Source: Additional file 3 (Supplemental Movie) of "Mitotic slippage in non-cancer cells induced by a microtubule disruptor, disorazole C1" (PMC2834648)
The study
The authors treat cultured human non-cancer and cancer cells with disorazole C1 (DZ), a synthetic version of a myxobacterial natural product that depolymerizes microtubules. They follow cell division, nuclear shape and cell survival, and compare DZ with the known microtubule drugs vinblastine and taxol.

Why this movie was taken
It is the live-imaging part of the work. The text indicates UPCI:SCC40 cells, a human oral squamous cell carcinoma line, stably expressing GFP-tagged histone H2B. They were chosen because the non-cancer RPE-hTERT line transfected poorly. Cells were given 10 nM DZ for 16 hours before imaging. It is one grey-scale epifluorescence view at 37°C; bright signal is GFP-H2B, which marks chromatin. Microtubules and cell outlines are not labelled. The paper gives a 9.5-hour recording window, but the frames show no clock or scale bar, and the frame interval is not given.

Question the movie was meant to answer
What happens over time to the chromosomes and nuclei of cells exposed to DZ?

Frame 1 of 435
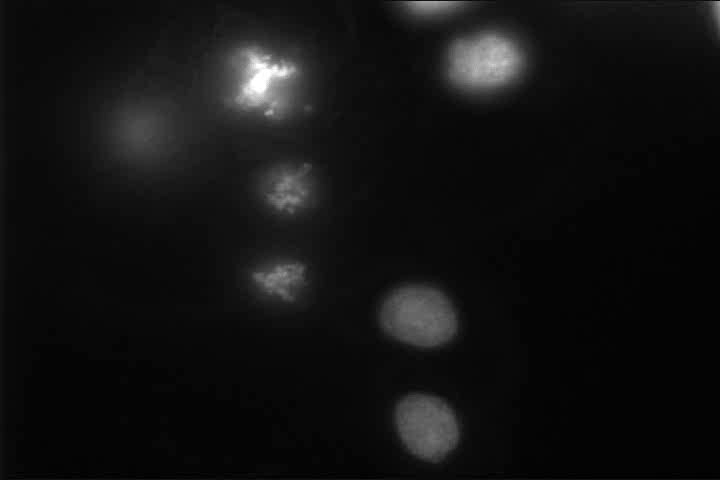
These oral carcinoma cells carry GFP-H2B in their nucleosomes, so the signal reports how chromatin is packed and where the chromosomes lie. Normally a cell entering mitosis condenses its chromosomes and dissolves its nuclear envelope. Spindle microtubules then capture the kinetochores, line the chromosomes up on a plate and, once all are attached, let the checkpoint release APC/C to cut the sisters apart. Disorazole depolymerizes those microtubules, so the movie asks what becomes of chromosomes that cannot be properly captured: prolonged arrest, death, or exit without segregation.

After 16 hours in drug, the population is mixed. Three chromatin masses are condensed into ragged clumps with protruding chromosome arms, and none forms a metaphase plate, as expected if spindles are missing or defective and the checkpoint is holding the cells in a prometaphase-like state. The two smaller, dimmer masses are probably separate arrested cells, although without cell outlines I cannot exclude a shared origin. The brightest may simply express more H2B or be more compacted. Three other cells in clear view keep smooth, oval interphase nuclei with decondensed chromatin, so they have probably not yet entered mitosis under drug. A diffuse glow beside the clumps is probably a rounded cell above focus.

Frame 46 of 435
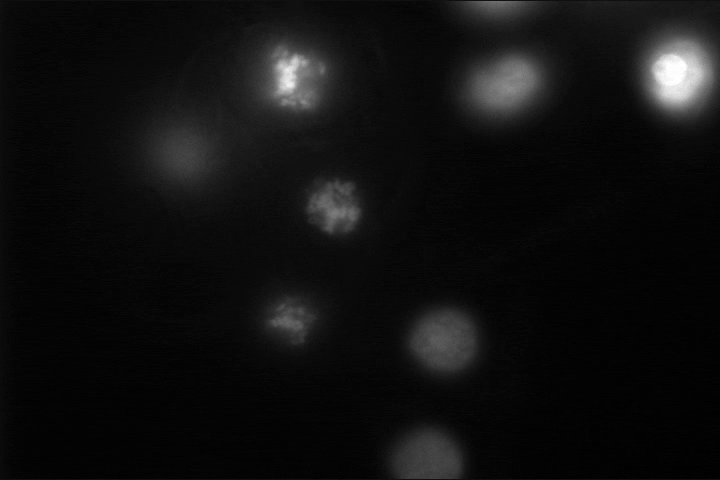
The three condensed cells remain arrested: over roughly an hour, if the frames span the 9.5-hour window evenly, none forms a plate, separates sisters or decondenses. Unattached kinetochores probably keep generating the Mad2/BubR1 inhibitor of APC/C, so cyclin B persists and Cdk1 holds the chromosomes condensed. The chromosomes are not frozen, however. The brightest clump loosens from a jagged mass into a broader, patchy cluster, and the middle one opens into a round ball with gaps between chromosomes. With no bipolar spindle pulling them to an equator, such reshuffling probably reflects residual microtubules, cytoplasmic flow or the cell turning, which one focal plane cannot distinguish.

The interphase nuclei stay smooth and uncondensed, so none has entered mitosis; their rounder, softer outlines may be partly focus. A very bright cell has moved in against its neighbours' drift. Its smooth, compact disc within a halo could be dying, pyknotic chromatin, or simply overlapping nuclei.

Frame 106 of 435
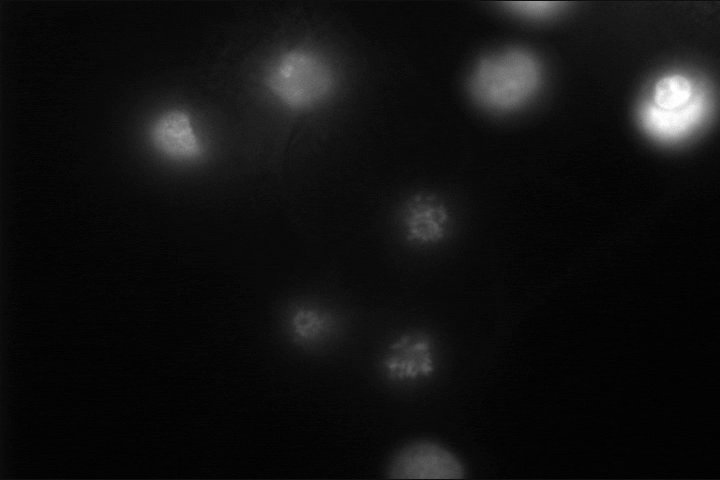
Disorazole is not blocking entry into mitosis. The interphase nucleus nearest the arrested cells passed from smooth to finely granular, as in prophase, and then to a ragged chromosome clump, within about 40 minutes if the images are evenly spaced. Cdk1 activation and probable envelope breakdown therefore proceed, but the chromosomes scatter without forming a plate, suggesting this cell has joined the arrest.

The two dimmer arrested cells stay condensed. Their chromosomes rearrange into open, ring-like clusters, perhaps around residual microtubule asters or simply cut differently by focus.

The brightest clump may be leaving mitosis: its condensed patches give way to a smooth, rounded mass with one small bright spot, with no visible sister separation. Slow cyclin B loss despite the checkpoint (slippage) would do this, though defocus could mimic it. The diffuse neighbour resolves into compact, sharp-edged chromatin, state unclear.

In the very bright cell, the disc now shows internal lobes against a larger crescent, weakening my pyknosis reading and favouring overlapping nuclei or one lobed nucleus.

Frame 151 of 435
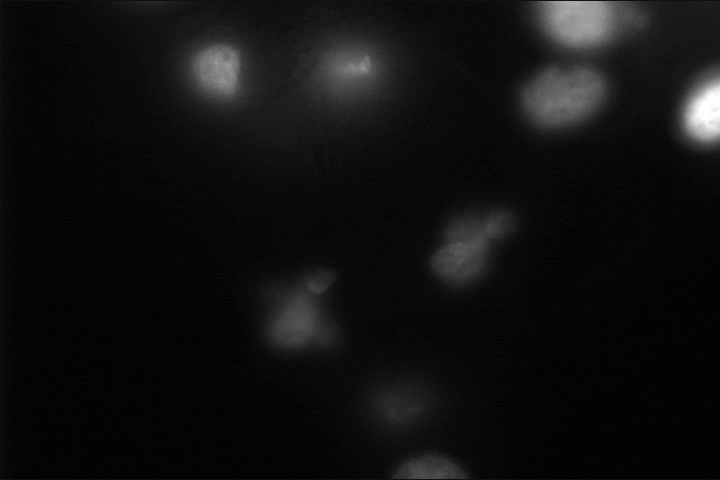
Two of the three dim arrested cells now leave mitosis without a visible metaphase plate or an orderly split into two. In the upper cell, the chromosomes pass, between images about 20 minutes apart, from an open ring to three or four smooth, separate bodies, which then swell, soften and come to lie together as a lobed mass. The lower-left cell follows slightly later by a different visible route: its chromosomes first draw into a tighter, spiky clump, then reappear as one broad, soft mass with a small separate body beside it. Both chromatin areas nearly double over the interval, although blur adds to this. The swelling suggests Cdk1 activity has fallen, letting chromatin decondense and envelopes re-form around scattered chromosome groups, giving lobed nuclei and micronuclei. It also argues against apoptotic fragments, which normally stay compact. Slippage fits best, though a failed multipolar anaphase could also produce the upper cell's separate groups.

The third cell holds discrete chromosomes for most of the interval, then blurs, so exit and defocus are indistinguishable. Timing evidently varies between cells.

The brightest clump again shows condensed spots and a bright streak within its haze, weakening my earlier exit reading and favouring a cell out of focus. The large interphase nuclei remain uncondensed.

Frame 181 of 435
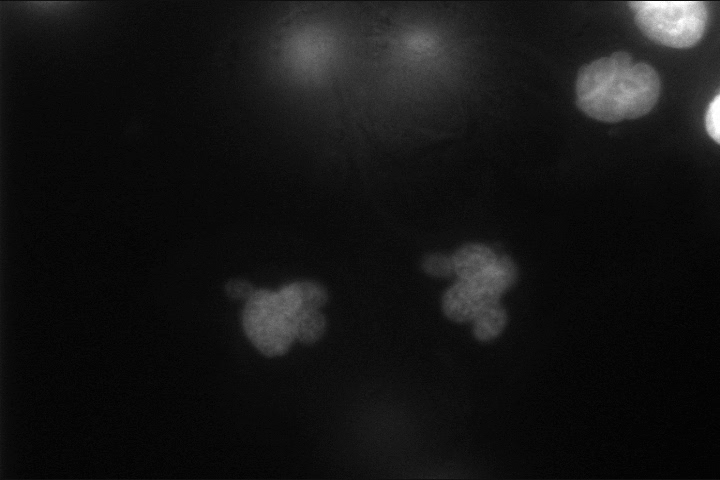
The two cells that left mitosis have settled into interphase with multilobed nuclei. Their chromatin is now finely textured and decondensed, and each cell keeps a cluster of rounded lobes with a small satellite at its edge, probably a micronucleus. This strengthens the slippage reading: envelopes probably re-formed around scattered chromosome groups that no spindle had gathered into two sets. The lobes shift but neither merge into one oval nor shrink into dense apoptotic bodies, so these cells survive so far, probably with doubled DNA.

Focus has moved toward the flattened cells, so part of the sharpening is optical. It also corrects my earlier account of smooth interphase nuclei: the large nucleus nearest the rounded cells has deep folds and a small bud. That cell may have slipped before recording began, although folding of an interphase envelope is also possible. Beside it a second bright cell comes into view and focus, with a rounded nucleus and a dark, nucleolus-like gap. It is not the very bright cell with the disc and crescent, which is drifting out of view with its state unresolved.

The two cells at the top and the third dim cell blur out as focus shifts, as rounded cells sitting higher would, so their mitotic state is unreadable.

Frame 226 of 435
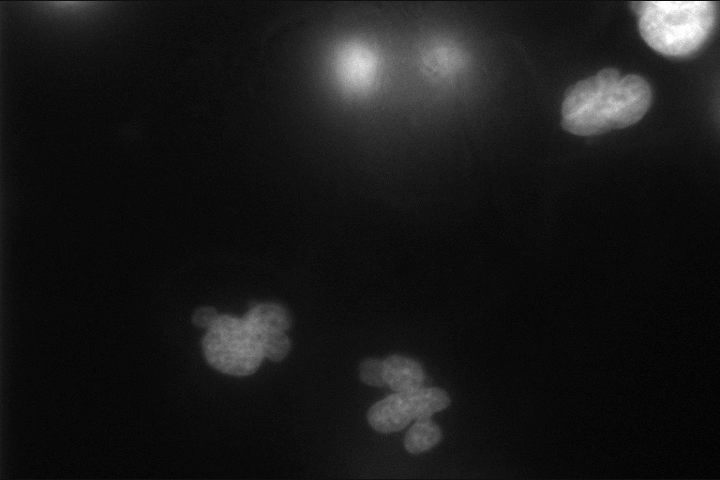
The two slipped cells remain alive in interphase, and the right-hand one is moving and reshaping its divided nucleus. Over about an hour, if the images span 9.5 hours evenly, its lobes travel together away from the rounded cells and splay into a dim satellite beside one round lobe, an elongated middle body and a lower lobe held by narrow contacts. Cell crawling and spreading may be pulling on lobes enclosed in weak or separate envelopes; passive drift could explain some of the travel, but not the splaying. The motor is not visible. In RPE-1 cells, nuclei formed after slippage are soft and are deformed mainly by microtubules rather than actin [PMC13672370], so microtubules that survive the drug are as plausible a source of force as actomyosin.

Each lobe keeps finely textured, decondensed chromatin, so this is neither apoptotic fragmentation nor a new mitosis. The other slipped nucleus keeps its lobes and satellite, suggesting that the abnormal architecture is stable. The folded nucleus elongates and turns but keeps its bud and grooves. The two rounded cells brighten unequally but stay out of focus, so arrest, exit and death remain indistinguishable there.

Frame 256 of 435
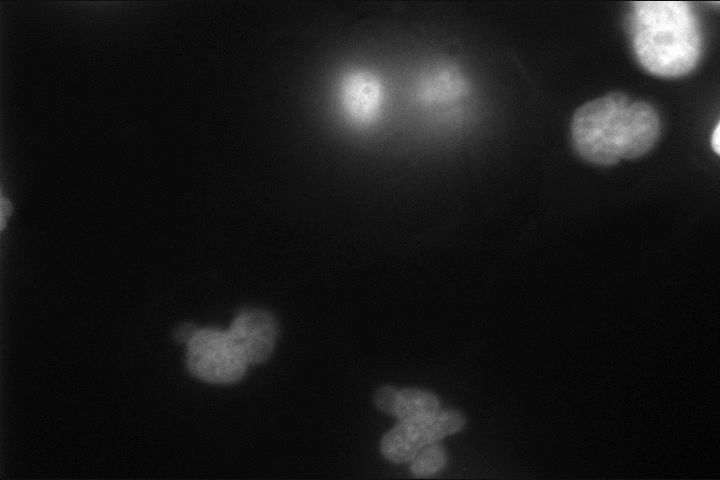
The slipped cells stay in interphase, and their nuclear lobes remain mobile but do not fuse. In the right-hand cell, the lobes that had splayed apart draw back together over roughly 40 minutes, if images are evenly spaced, with the lower lobe now tucked against the middle body. The earlier spreading was therefore reversible, as expected if changing cell shape or cytoskeletal forces push loosely connected lobes around. Its neighbour's lobes overlap more, but its satellite persists. Chromatin in both cells stays decondensed, with no sign of death or mitotic re-entry.

The folded nucleus rounds up and its grooves and bud soften, perhaps because the cell is less spread, although slight defocus contributes. It has not condensed chromosomes. The bright cell beside it shows an oval nucleus with a dark, nucleolus-like gap, as expected of living interphase. This is not the earlier disc-and-crescent cell, so it does not settle whether that cell was pyknotic.

The brighter rounded cell sharpens into a compact, smooth-edged mass with finely mottled chromatin and a small, off-centre dark gap. No chromosome arms stand out, and the gap is small and round like a nucleolus, so decondensed chromatin is now more likely than a chromosome ring, although the focus is still soft.

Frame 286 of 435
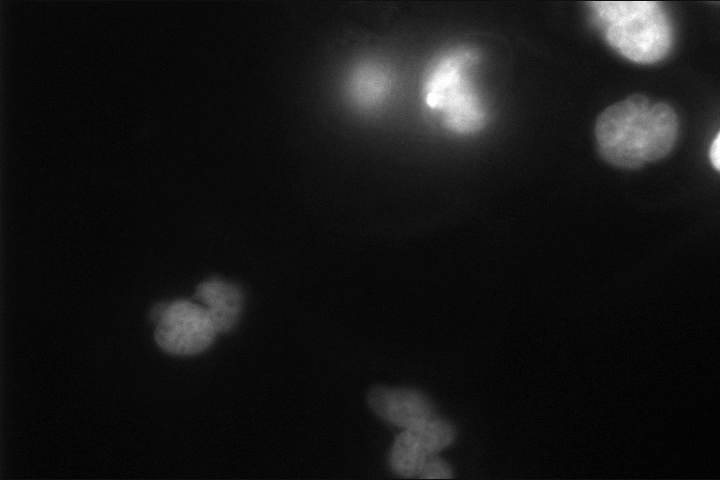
The right-hand rounded cell, whose chromosomes formed the brightest clump at the start, brings its chromatin back into focus without showing a metaphase plate or two separating sister sets. Its diffuse glow sharpens first into a textured, rounded mass with a bright spot on its edge and a hazier portion below, then into a broad crescent that keeps the spot. Since the neighbouring nuclei do not sharpen with it, the cell has probably settled or turned rather than the focus simply changing. Slippage into a lobed nucleus followed by re-spreading would fit. A bent chromosome mass still in arrest, or early apoptotic compaction, cannot be excluded, because no discrete arms or scattered fragments are visible. The other rounded cell blurs again, so its nucleolus-like gap cannot be followed.

The two slipped cells keep decondensed, lobed chromatin. One nucleus develops a narrower cleft between its main lobes; in the other, the upper lobes draw into an elongated body, though overlap could mimic fusion. The folded nucleus retains a distinct bud, so its earlier softening was probably mostly defocus.

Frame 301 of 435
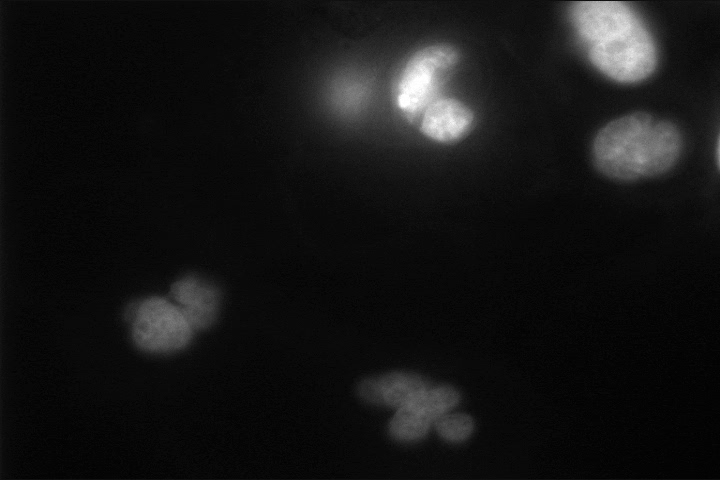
The right-hand rounded cell now looks like another cell that has left mitosis with a divided nucleus. Over about 20 minutes, if images are evenly spaced, its lower chromatin resolves into a rounded, sharp-edged lobe with the mottled texture of decondensed chromatin, beside a curved larger body. This favours slippage over continued arrest, the alternative I kept open last time. Because this cell began as the brightest condensed clump, all three cells arrested at the start now appear to have left mitosis without an observed division. Its exit itself was probably earlier, hidden by defocus, and re-spreading has now brought the lobes into view. The bright spot persists on the curved body and could be a micronucleus or locally compacted chromatin, so early damage is not excluded. Two overlapping nuclei also remain possible without cell outlines.

In the right-hand slipped cell, the nucleus spreads again and one small round lobe stands almost separate, so the lobes have not fused. The other slipped nucleus keeps its cleft and satellite. The bright cell beside the folded nucleus keeps an elongated interphase nucleus. The remaining rounded cell dims into blur, its state unreadable.

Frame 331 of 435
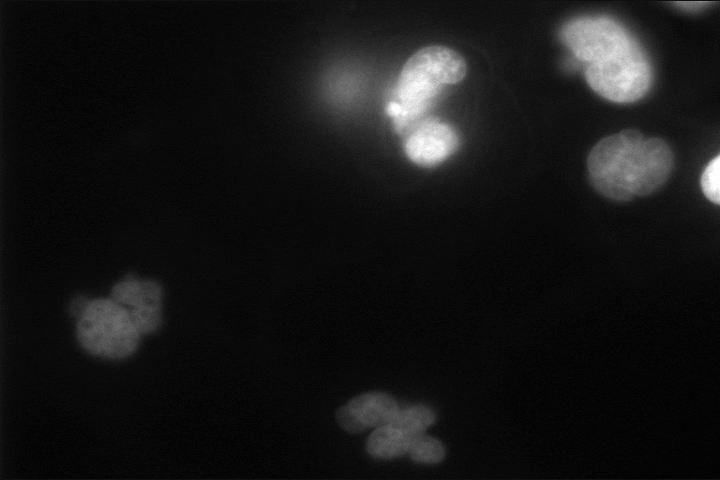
The right-hand rounded cell continues into interphase with a divided nucleus, strengthening the slippage reading. As it probably re-spreads, the upper end of its curved body broadens into a smooth-edged lobe whose dark gaps suggest decondensing chromatin. The lower lobe moves away but stays joined by a tapering neck, more like lobes of one nucleus than two overlapping cells. A faint arc around both may be the cell's edge. The bright spot now juts from the surface as a compact knob; it could be a micronucleus or locally condensed, damaged chromatin, but there is no wider fragmentation.

The bright cell beside the folded nucleus, now fully in view, has a deep notch with a dim satellite beside it. My oval reading of its nucleus was therefore incomplete: this cell may also have slipped earlier.

The left slipped cell shifts outward by about two thirds of its nuclear width in 40 minutes, while the right-hand one moves about half as far and at an angle to it, so they are probably crawling rather than drifting together. Their lobes and satellites persist. A round dark gap in the left cell's large lobe is now distinct and looks like a nucleolus, as expected of an active interphase nucleus. The folded nucleus keeps its bud. The blurred rounded cell remains unreadable.

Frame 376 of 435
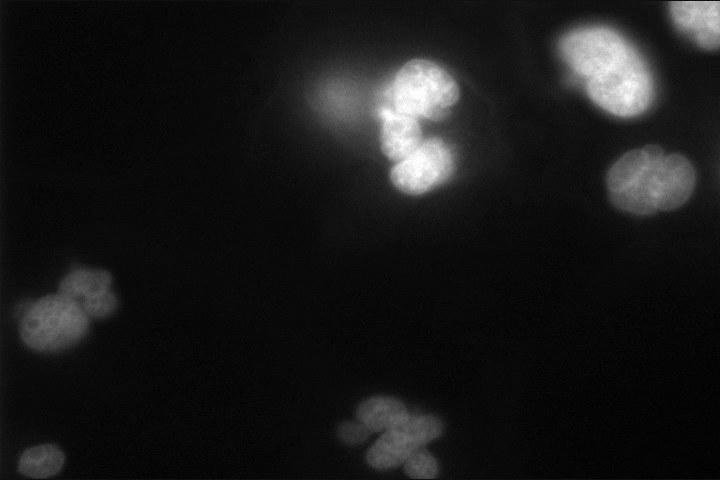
The right-hand rounded cell finishes opening its divided nucleus. The curved body changes little at first, then over the last third of the interval pinches into a round upper lobe and a smaller middle lobe. With the lower lobe, which moves back against them, these make a chain of three in contact. All three have the mottled, dark-gapped texture of decondensed chromatin, so this is interphase remodelling, not a late chromosome segregation. Probably the cell is flattening and unfolding lobes that already had their own envelopes. The bright knob shrinks to a small spot at the junction, with no further compaction, which weakens the damage reading.

The left slipped cell travels outward, its smaller lobes swinging away from the large one across a deeper cleft. In the other slipped cell, the dim satellite stands clearer of the lobes. Neighbours move in different directions, which argues for crawling despite the drug. No nucleus in focus condenses or fragments, so these cells stay alive and in interphase. The blurred cell remains unreadable.

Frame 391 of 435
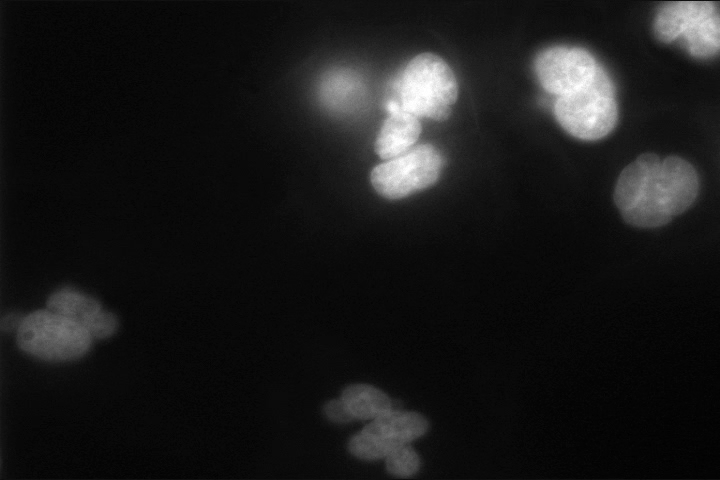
The bright cell beside the folded nucleus now shows its divided nucleus more plainly, strengthening the earlier suggestion that it too slipped out of mitosis. As it moves toward the three-lobed cell, two rounded lobes become distinct, meeting along a sharp border with the dim satellite still beside the cleft. Their mottled chromatin shows no condensation, so the change is probably interphase lobes shifting as the cell turns. Two nuclei left by failed cytokinesis would look similar. Its neighbour at the corner comes further into view with a deeply notched nucleus, hinting at the same history.

The three-lobed cell keeps its chain, but the lower lobe swings sideways and elongates, as if the lobes are linked flexibly. The left slipped cell draws its smaller lobes back against the large one, so its deep cleft was another reversible arrangement, while its satellite stands farther out. The other slipped cell moves with its lobes still grouped. The blurred cell brightens and tightens slightly, but focus could explain this, and its state remains unreadable.

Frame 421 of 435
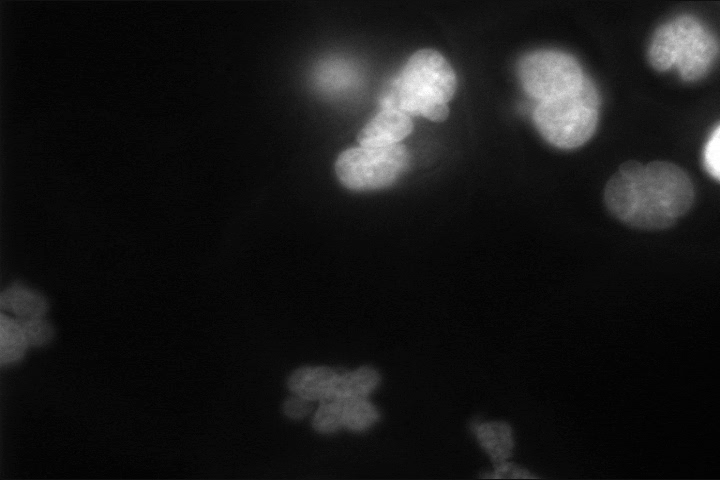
The slipped cells keep rearranging their nuclear lobes without fusing them, in keeping with separately enclosed chromatin masses. The right-hand slipped nucleus folds from a staggered chain into a compact cluster of at least four lobes, with its dim satellite still at the edge, over about 40 minutes if images are evenly spaced. Changing cell shape probably brings them together, whether driven by actomyosin or by residual microtubules. In the three-lobed cell, the lower lobes swing outward while the upper lobe stays nearly in place, and a small bud on that lobe becomes distinct. My count of three was therefore too low; the bud was partly visible before, so the nucleus has probably turned rather than budded anew. The bright knob dims without spreading or fragmenting.

The corner cell, now fully in view, has a deeply cleft nucleus, and a dim cell entering below has lobes joined by a narrow contact. Both suggest that other cells have left mitosis abnormally, though their histories are unseen and the field is too small to say how widespread this is. The left slipped cell travels partly out of view, while others move differently. No nucleus in focus condenses chromosomes or breaks into apoptotic bodies; the blurred cell remains unreadable.

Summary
Spindle microtubules normally gather chromosomes onto a plate, and attachment silences the checkpoint so sisters separate. In disorazole, cells still entered mitosis but probably could not complete this. The file holds 29 distinct images, each repeated for 15 frames; times assume they are evenly spaced over 9.5 hours, about 20 minutes apart. At the start, three chromatin masses were condensed and ragged, without a plate. By about 1.7 hours (frame 76), another nucleus had condensed into a chromosome clump. Between about 2.3 and 3.3 hours (frames 106–151), the two dim condensed cells left mitosis without orderly segregation: one formed several smooth bodies that swelled into a lobed mass, the other tightened briefly and then swelled. Slippage fits: cyclin B probably fell despite the checkpoint, and envelopes re-formed around scattered chromosome groups. Both nuclei stayed multilobed, with satellites, while in view. The third initial cell, the brightest clump, lost focus and had a divided interphase nucleus by about 6.5 hours (frame 301), its exit unseen. Lobes kept shifting until the end (frame 421, about 9.2 hours). No focused nucleus clearly fragmented into apoptotic bodies; one rounded cell stayed mostly blurred, its clearest view (frame 256) suggesting interphase.

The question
The movie answers the question partly. Chromosomes condense but form no visible plate (frames 1–106). At least two of the three initially condensed cells are seen to decondense without an orderly two-way split, becoming multilobed with probable micronuclei (frames 106–181). The third reappears already divided into lobes (frame 301). These nuclei remain lobed through frames 331 and 421. Other abnormal nuclei, such as the folded one and the notched bright one beside it, suggest the same history, but their mitoses were not seen. The very bright disc-and-crescent cell left view unexplained. The movie gives only minimum arrest times: over 2 hours for the two dim cells, and about an hour or more for the newly entering cell before it blurs. Nor does it show whether cells eventually die, how often slippage occurs, or that disorazole alone is responsible: few cells are visible, focus varies and no untreated control is shown.

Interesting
1. Nuclear lobes splay and regroup repeatedly without obvious fusion (frames 181–421). They may be separately enclosed yet flexibly tethered. I am confident of the movement, but not of the cause or separation. In RPE-1 cells, nuclei formed after slippage are soft and deformed by microtubules, and removing microtubules makes them more regular [PMC13672370]; persistent lobing here could therefore mean that some microtubules survive 10 nM drug, or that the lobes are separate from the start. Lamin, tubulin and membrane imaging in three dimensions, with acute myosin inhibition or a higher drug dose, would separate these.

2. Small satellites persist for hours beside slipped nuclei without visibly rejoining them. They are probably micronuclei holding stray chromosomes, whose envelopes often rupture irreversibly in other cells [PMC8080619]. I am moderately sure; thin bridges could be invisible here. A nuclear-import reporter, centromere labels and γH2AX/cGAS staining would test this.

3. Slipped cells move independently, suggesting crawling despite microtubule disruption: the left one travels about two nuclear widths in under three hours (frames 271–391) while the three-lobed cell moves less than half as far. I am moderately sure, because stage drift cannot explain unequal paths, but cell outlines are missing and nuclear movement within the cell is possible. Membrane and tubulin markers would separate crawling from nuclear displacement; actin inhibitors would test the motor.

